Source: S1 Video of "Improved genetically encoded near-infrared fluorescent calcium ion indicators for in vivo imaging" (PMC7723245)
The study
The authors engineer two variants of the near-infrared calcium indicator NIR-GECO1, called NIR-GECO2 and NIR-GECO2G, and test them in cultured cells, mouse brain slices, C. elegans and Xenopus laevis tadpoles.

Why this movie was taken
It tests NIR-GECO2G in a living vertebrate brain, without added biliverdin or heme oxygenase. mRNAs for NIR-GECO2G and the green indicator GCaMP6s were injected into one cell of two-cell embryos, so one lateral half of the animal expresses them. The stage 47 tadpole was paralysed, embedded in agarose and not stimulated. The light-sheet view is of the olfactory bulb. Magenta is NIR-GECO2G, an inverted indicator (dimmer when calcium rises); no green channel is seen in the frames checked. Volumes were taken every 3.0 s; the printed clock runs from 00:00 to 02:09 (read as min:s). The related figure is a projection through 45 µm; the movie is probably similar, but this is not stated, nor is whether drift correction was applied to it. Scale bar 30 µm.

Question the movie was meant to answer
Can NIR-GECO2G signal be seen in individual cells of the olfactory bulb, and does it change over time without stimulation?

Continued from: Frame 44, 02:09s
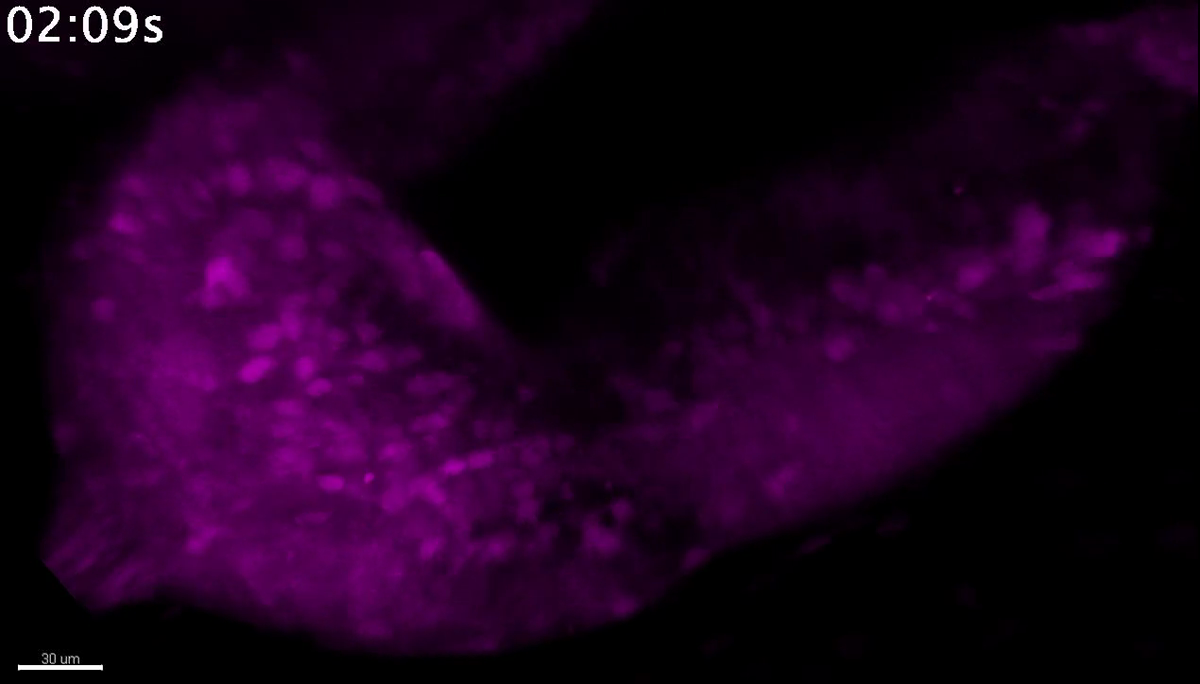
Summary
The olfactory bulb relays smell from nasal sensory axons through mitral cells, under local inhibition. Firing admits calcium, which dims NIR-GECO2G; pumps and exchangers then restore the signal. Many individual cell bodies hold signal from 00:00 without added biliverdin, so the tadpole's own supply is probably enough.

Most cells stay steady, while roughly one visible cell in eight fluctuates clearly. One of two touching cells fades by 00:18, is bright at 00:36 and 00:54 and dims after each, while its partner changes far less. A cell near the large oval cell drops by a quarter at 00:18, recovers at 00:33 and keeps cycling, often out of phase with the others. A third cell loses about 40% by 01:06 and is brighter than before by 01:21, and one cell in the oblique row brightens twice, at 01:30 and 02:00. Spontaneous firing and pauses, set by each cell's own currents or local inhibition, probably explain these changes. No bulb-wide wave appears.

By 02:06 the tissue has drifted 2 to 4 µm and lost about 9% of its signal, slowly, as bleaching, drift or both would produce. At 02:09 the tissue or the sampled depth shifts abruptly, so that frame cannot report calcium.

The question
The movie answers the first half clearly and the second half partly. NIR-GECO2G resolves many individual cell bodies, as 00:00 and 00:36 show, although deeper or overlapping cells and probable neuropil blur together. The signal changes without stimulation: the touching-pair cell recovers between 00:33 and 00:36, and again at 00:54, beside its steadier partner, and neighbours about 15 µm apart change in opposite directions at 01:06. That reversible, single-cell pattern favours calcium over bleaching. Attribution to calcium remains probable rather than proven, because the green channel is not shown, no spikes were recorded and small depth shifts can mimic dimming, as 02:09 warns. The gradual fades and changes in the looser band are weaker evidence.

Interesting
1. At least two cells spend longer dim than bright through about 00:57, with bright spells as short as one 3 s step, and touching neighbours behave differently. They may fire tonically with brief pauses; in anaesthetised rats, mitral-cell bursts are also asynchronous between adjacent cells (PMC4254087). Confidence is low to moderate: there are few cycles, cell types are unknown, and the touching-pair cell shows no full bright spell after 01:00. Simultaneous GCaMP6s imaging and patch recording, with GABA receptor blockers, would test firing and inhibition.

2. Where the cluster meets the looser band, dark gaps lie among very bright, irregular cells (00:00–01:48). They could be non-expressing cells, vessels or light-absorbing pigment. The gaps are clear but their identity is not. A co-injected membrane marker, a nuclear stain and a vascular dye would separate these.

3. Fine parallel streaks fill the tapering corner beside the cluster (00:36–01:48). They could be an axon bundle carrying the indicator, perhaps the olfactory nerve. Confidence is low; folded tissue or imaging streaks could look similar. Dye tracing from the nose and acetylated tubulin staining would test this, and odour delivery would show whether the bundle responds before the cell bodies.

